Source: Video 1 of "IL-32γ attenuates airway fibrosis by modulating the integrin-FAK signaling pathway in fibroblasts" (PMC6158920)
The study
The authors test what recombinant human IL-32γ does in mouse models of chronic airway inflammation and bleomycin-induced lung fibrosis, and in cultured human lung fibroblasts (MRC-5 line), including integrin-FAK signalling.

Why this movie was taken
To follow where IL-32γ added from outside is located over time. Live MRC-5 cells in an imaging dish were treated with IL-32γ labelled with the fluorescent dye Flamma496 (green, the only colour); after 10 min the cells were washed with medium. Green therefore reports the added IL-32γ; no separate membrane or nuclear marker is described. Single panel, Nikon Ti-E inverted fluorescence microscope with EMCCD camera; 600× is given for the matching figure. The printed clock runs from 00:00 to 00:55, probably hours:minutes, since the paper describes imaging for 60 min. Whether 00:00 is dye addition or the start of imaging is not stated. No scale bar. How this differs from Video 2 is not stated.

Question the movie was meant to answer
Where is the added labelled IL-32γ relative to the cell, and does its location or signal change over about an hour?

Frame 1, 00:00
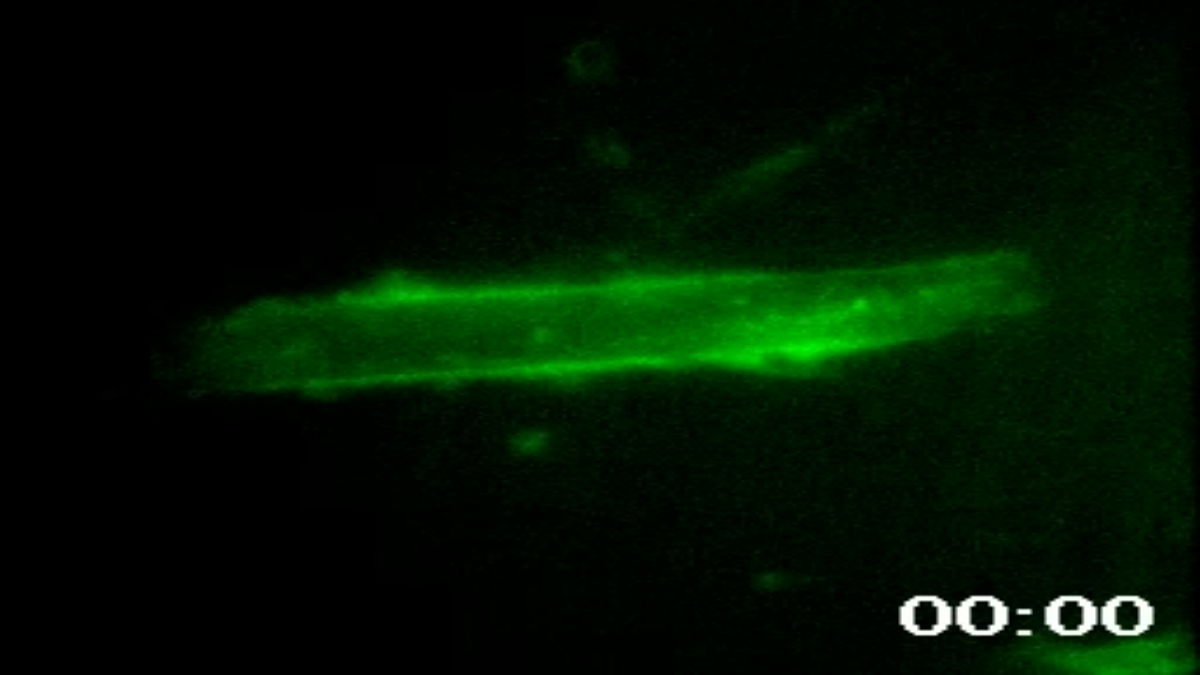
An MRC-5 lung fibroblast, stretched into the spindle shape typical of its type, is carrying IL-32γ that was added from outside. Fibroblasts like this one build and pull on the collagen matrix, gripping it through integrins that recruit focal adhesion kinase (FAK) inside the cell; in fibrosis, this adhesion signalling helps sustain matrix production. IL-32 has no firmly established classical receptor, but other work reports that it binds integrins such as αVβ3, so the cell surface is a plausible first stop. The movie asks whether the labelled cytokine stays there, enters the cell or is lost over about an hour.

At the clock's zero, IL-32γ already decorates the cell, most strongly along both long margins, with a broad bright patch on one flank and fainter signal across the body. This fits binding at the plasma membrane, although membrane seen edge-on would look brighter at the margins even if binding were uniform. The weak central signal could come from the upper and lower surfaces, and the few small spots could be clusters on the membrane or early endocytic vesicles. Without a membrane marker or an unbound-dye control, neither internalisation nor integrin binding can be concluded from this frame.

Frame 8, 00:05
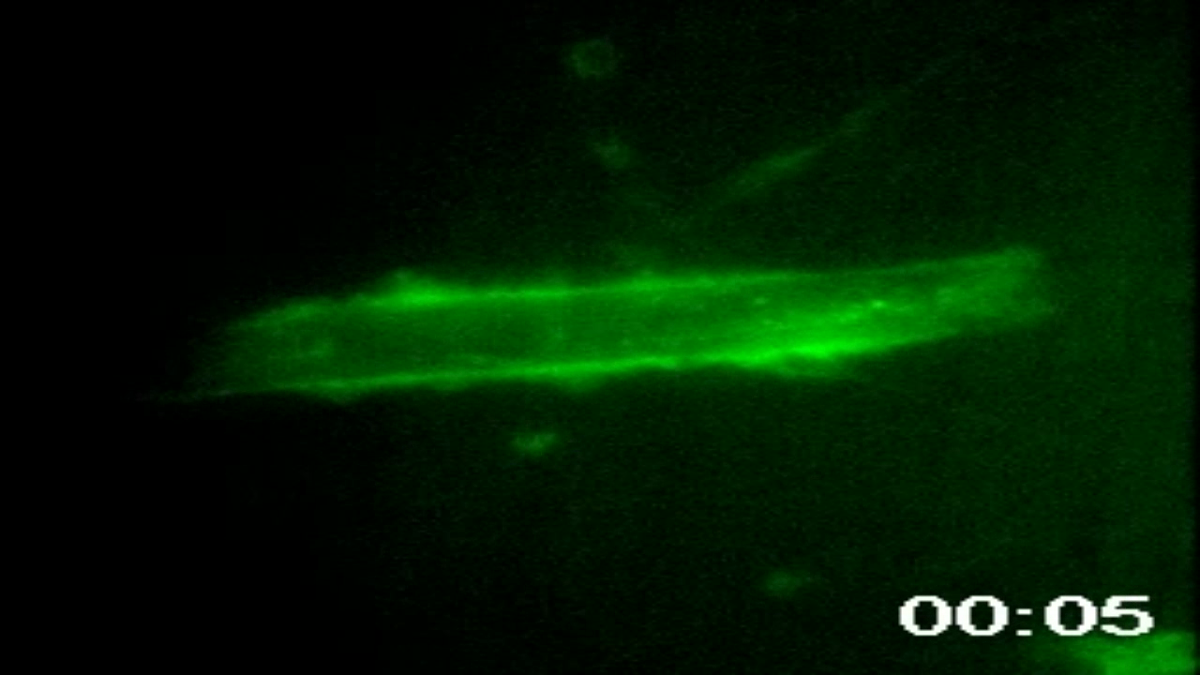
The fibroblast holds most of its labelled IL-32γ in the same places over these five minutes, with no clear net transfer inward. Both long margins and the patch on one flank stay strongly labelled, and no cluster of vesicles builds up near the cell centre. In other cells, receptor-driven endocytosis can deliver cargo to early endosomes within minutes, so rapid bulk uptake looks unlikely here, although slower or dim uptake could be missed.

The brightest spot, beside the flank patch, moves toward the broad end about twice as far as nearby debris does, while the broad end itself edges forward little beyond the shared drift. It could be a surface cluster carried with the cortex or a moving vesicle. The upper edge of the tapered end draws in slightly behind a thin tip that holds its place, an early sign of retraction. The haze outside the cell roughly doubles, so small brightness gains cannot be read as more binding.

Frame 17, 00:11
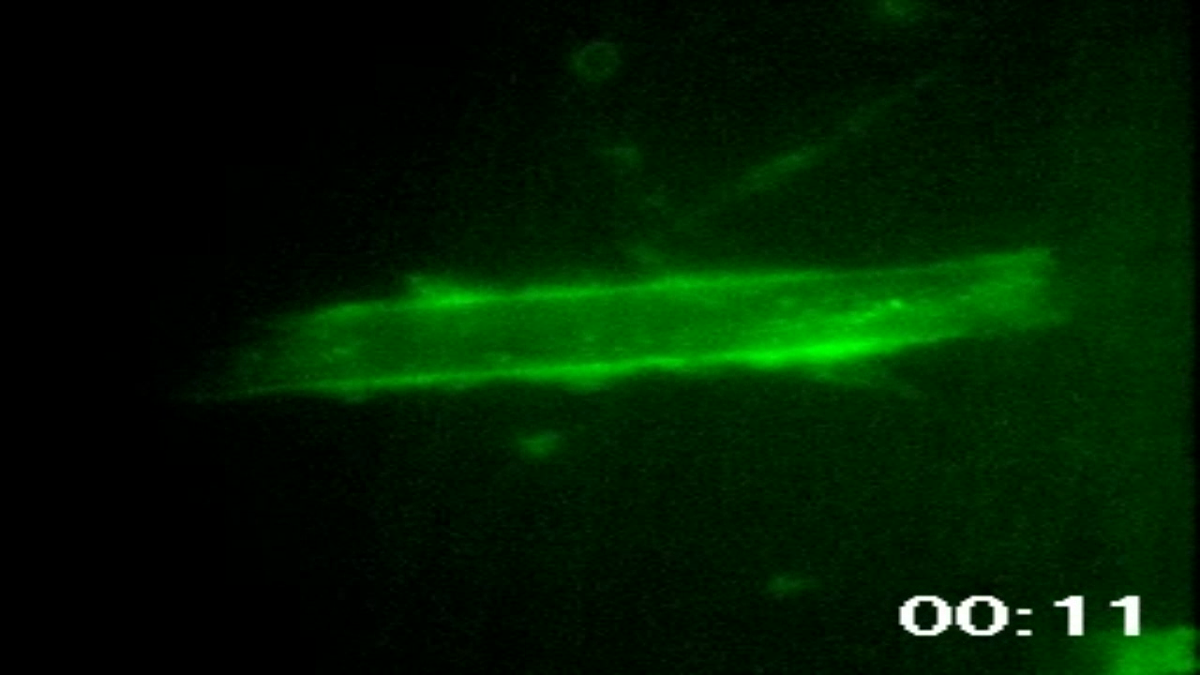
The fibroblast is shifting toward its broad end while its tapered end draws in faster, which strengthens the retraction suggested in the last note. The upper edge of the tapered end pulls back by about 5% of cell length in six minutes, whereas the thin tip below it hardly moves. The broad end advances by about 1.5%, and the bump on the upper margin and the brightest spot move the same way by similar amounts; nearby debris barely shifts. This fits early polarised movement, with actomyosin pulling in the rear as some adhesions release and the tip stays anchored. Nothing here shows that IL-32γ causes it; fibroblasts do this spontaneously, and light stress is possible.

Beside the bright flank patch, the cell appears to extend a thin, pointed process over several minutes, perhaps a filopodium-like protrusion. IL-32γ signal extends along it, consistent with labelled plasma membrane.

Both margins remain strongly labelled. A few fine spots are clearer near the retracting end and along the body, perhaps early endocytic vesicles or gathered membrane, but no perinuclear pool forms.

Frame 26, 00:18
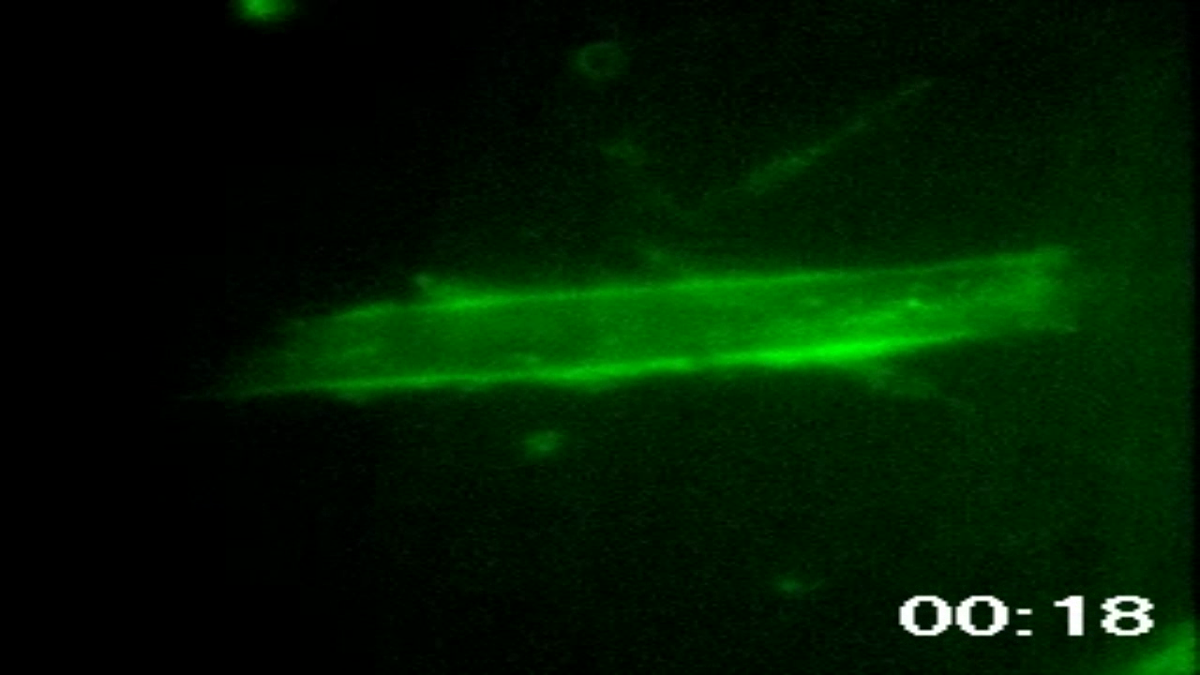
The fibroblast keeps advancing at its broad end while its tapered end retracts more slowly than before. The upper edge of the tapered end still draws in, but its thin tip nearly holds its place, which suggests that remaining adhesions there still carry load. At the opposite end, the whole front moves forward beyond the shared drift.

Beside the flank patch, the thin process lengthens steadily and broadens at its base into a tapered web. It therefore no longer looks like a simple filopodium, as suggested earlier, but more like a small lamellar protrusion with a fine tip, probably driven by actin assembly. Its faint IL-32γ signal could come from labelled membrane moving into the new extension. Fresh binding cannot be excluded.

The brightest spot moves toward the advancing end at a similar pace, so it may be carried with the cortex rather than actively transported. The lower margin keeps its label, but the upper margin begins to lose brightness, by about a tenth. Immobile labelled debris does not dim over the same minutes, so bleaching alone is a poor explanation. The fine spots form no perinuclear pool.

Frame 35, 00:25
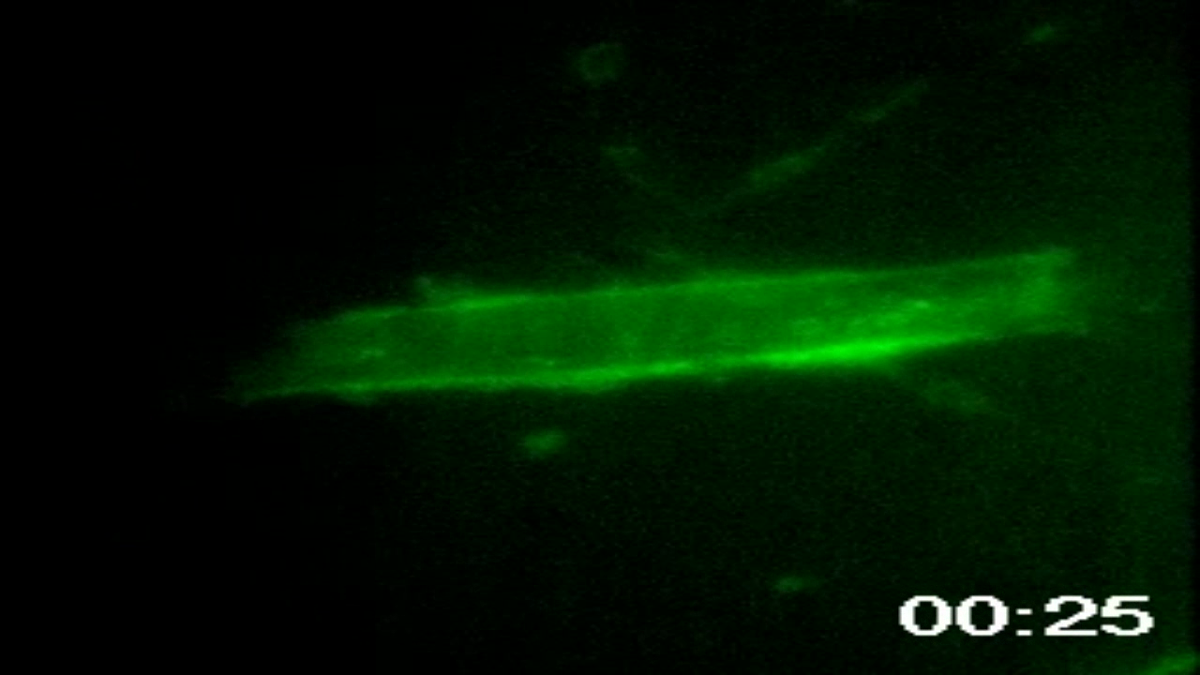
The fibroblast keeps advancing slightly at its broad end, while its opposite tip loses its last fine strand. That strand fades and shortens gradually, and the body edge behind it draws in a little. If this is a real retraction, the tip adhesions I thought were carrying the load are now letting go, though dimming of so thin a structure could contribute. Gaining area at one end and giving it up at the other fits continuing polarised movement.

The bump on the upper margin becomes a small outlier: its outer point stays fixed while the margin beneath begins to slide past. It is probably a local adhesion site drawing out a short retraction fibre.

The flank process advances against stationary debris. Its widest part has moved outward and its base has narrowed, like a small lamella on a thin stalk, if it belongs to this cell.

IL-32γ still marks both margins and the flank patch, but the upper margin has lost about a quarter of its initial signal while the lower has lost about a tenth. No perinuclear pool appears. Labelled particles drifting through the medium mean some additional binding remains possible.

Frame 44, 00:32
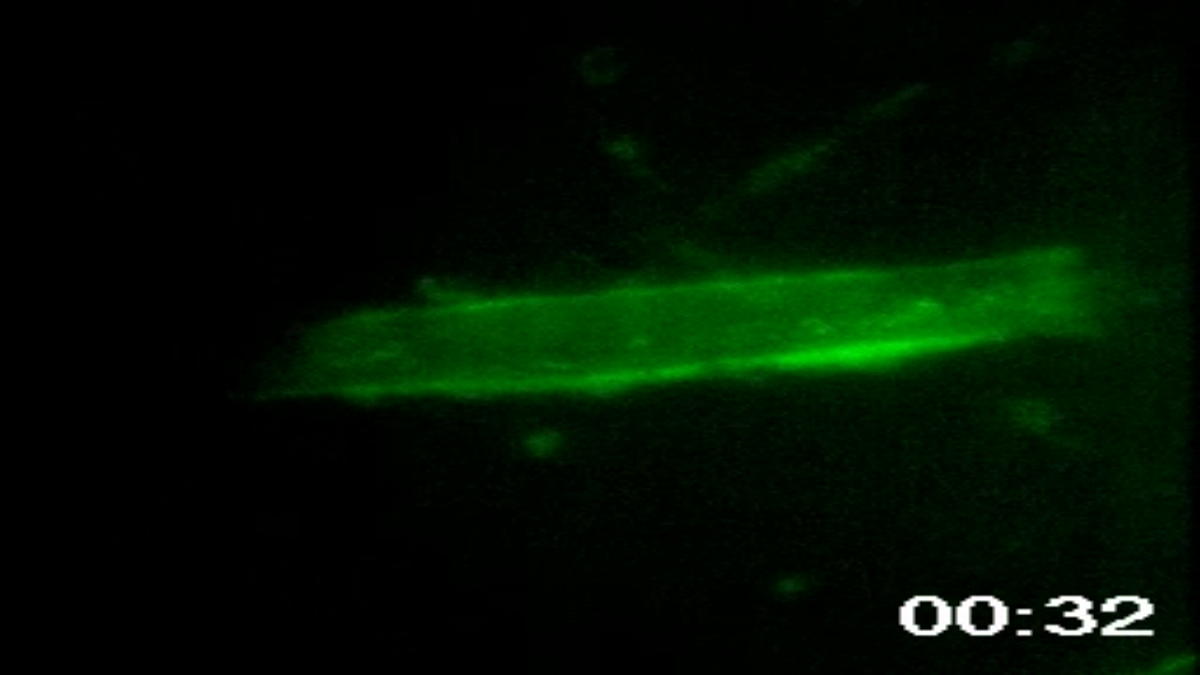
The fibroblast loses any visible connection to the flank process while its tapered end goes on drawing in. The stalk thins and fades first, and by about 00:28 a dark gap separates the process from the margin. The rounded remainder keeps moving outward at about the pace the process had before, while nearby debris stays put, with a faint strand ahead of it. My reading of a lamella advancing on a stalk now looks doubtful, because losing the link changes its motion so little. It could be a fragment that has pinched off, a swelling sliding along a tether too thin to see, or a separate body passing beside the cell.

The tapered end retracts by about 2% of cell length beyond debris drift, more than the broad end gains. The upper bump's point stays in place as the margin withdraws below it, leaving a short strand, as a retraction fibre would.

IL-32γ remains strongest at the flank patch and lower margin. The upper margin dims further without its outer edge blurring, so focus is an unlikely cause. Spots toward the broad end persist and shift little, so they could be surface clusters or endosomes. No perinuclear pool forms.

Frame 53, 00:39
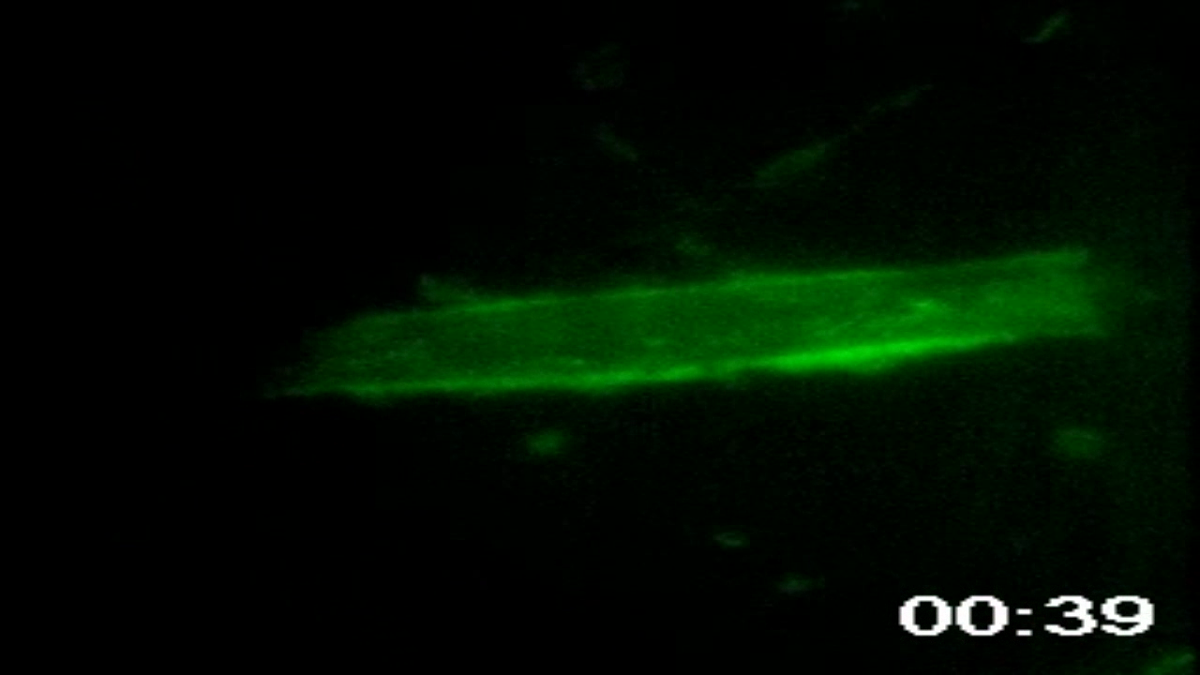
The front of the fibroblast has almost stopped advancing, while its tapered end keeps slowly drawing in. The broad end gains little beyond shared drift and the brightest spot stays put, so the forward half is now nearly stationary. At the other end, the tip shortens and the sloping edge behind it withdraws. The point of the upper bump holds still as the margin slides away beneath it, so its stillness reflects a local anchor rather than a resting cell edge. Continued rear withdrawal without equal front advance means that the cell is shortening slightly.

The rounded body beside the flank moves steadily farther away and loses the strand ahead of it. With no visible link to the cell, my lamella interpretation weakens further, favouring a separate fragment or passing body, although a very thin tether remains possible.

The flank patch stays strongest and the lower margin keeps most of its label, whereas the upper margin has lost about 40% of its initial signal. A spot near the broad end persists almost in place, as a surface cluster or tethered endosome would. No perinuclear pool forms after 39 minutes on the clock; slow uptake into dim vesicles could still be missed.

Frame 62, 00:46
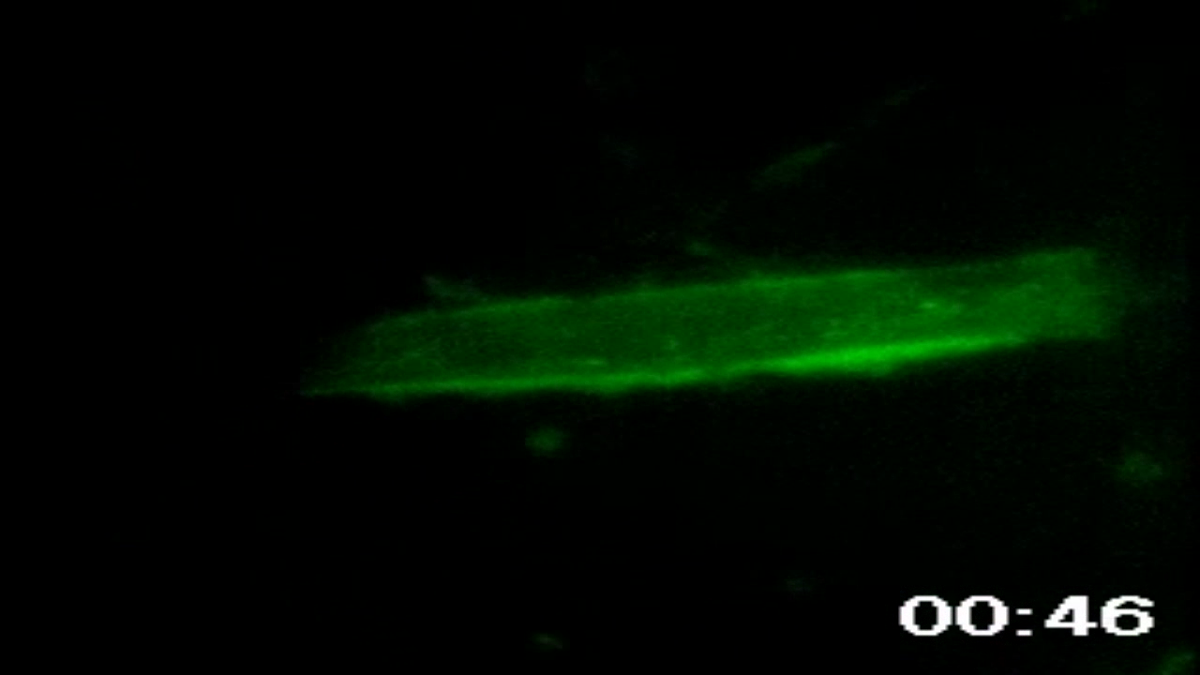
The fibroblast keeps pulling in its tapered end. The tip and the sloping edge behind it withdraw together by about 3% of cell length over these minutes while debris stays in place, so this is more than fading of a thin tip. Actomyosin pulling against weakening rear adhesions probably drives it. The point of the upper bump barely moves and remains joined to the withdrawing margin by a short strand. The broad end gains less than the rear gives up.

Farther along the upper margin, a short, thin spike becomes visible, linking the cell to a spot that had looked separate. It could be a filopodium or retraction fibre carrying labelled membrane, or a strand coming into focus.

The rounded body continues away, growing dimmer and more diffuse, which further favours a separate drifting object over a lamella.

IL-32γ remains strongest along the lower margin and flank patch even as the surrounding haze falls, as expected for cell-associated ligand. The upper margin now carries about half its initial signal. A few mid-body spots look sharper, partly because the haze is lower, but they do not gather near the cell centre, so bulk uptake is still not evident.

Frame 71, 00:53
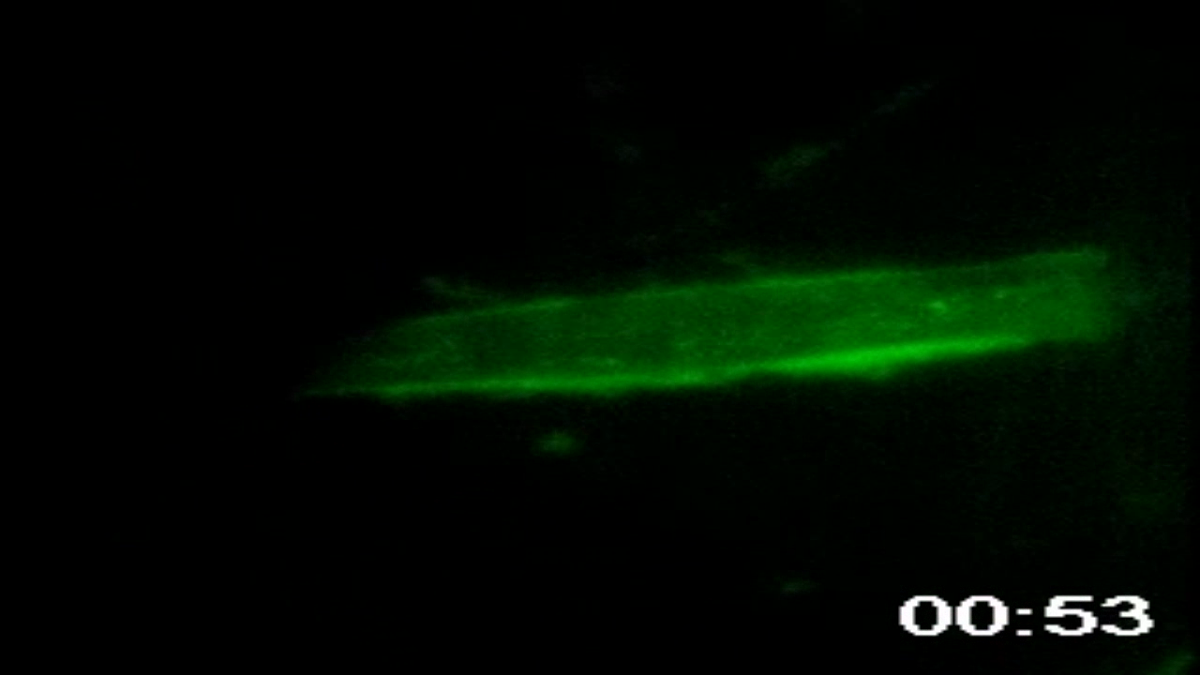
The fibroblast draws in or folds down the short spike on its upper margin. Its labelled outer end jumps toward the broad end between about 00:47 and 00:48, then continues more gradually that way and closer to the margin until about 00:52. A filopodium or retraction fibre that had lost its outer attachment could do this, more readily than a strand merely changing focus.

The tapered tip holds its position but stays faint, while the sloping edge behind it continues to draw in slightly. The last tip adhesions therefore seem to hold as the rest of the rear thins. The broad end gains no clear ground. The rounded body shifts farther from the cell and is almost invisible by 00:53, still favouring a separate object.

IL-32γ remains concentrated at the lower margin and flank patch; the upper margin now stands out only weakly from the body. Near the broad end, one spot looks more compact, and a second, visible from about 00:50, keeps its place. They could be surface clusters or slow endosomes, but no perinuclear pool forms. Over nearly an hour, the movie supports lasting cell association, possibly mostly at the surface, without excluding limited uptake.

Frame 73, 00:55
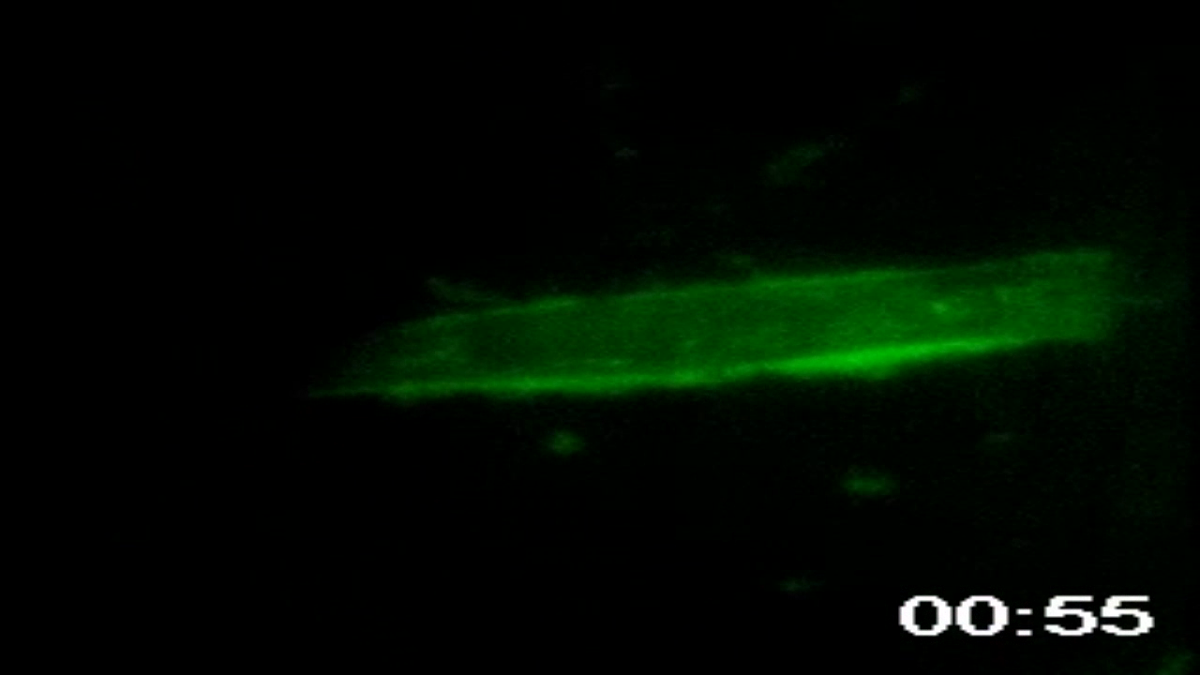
The fibroblast ends the movie holding its shape and most of its labelled IL-32γ in the same places. Its lower margin and flank patch stay strongest, while the upper margin is only weakly marked. The tapered tip shifts no farther than the nearest labelled debris, which is itself moving, so there is no clear new retraction of the tip.

Near the broad end, the main spot persists but softens, while the second loses its compact form by 00:55. That weakens my reading of the second as a stable cluster; a vesicle moving out of focus or a cluster dispersing could do the same.

Two labelled bodies appear away from the flank between 00:54 and 00:55, with no visible path from the cell. They probably drifted into the focal plane rather than being shed, which makes a separate origin for the earlier rounded body more plausible.

Over 55 minutes of clock time, added IL-32γ stays cell-associated without a perinuclear pool. This favours surface retention, but cannot identify integrin binding or exclude limited uptake.

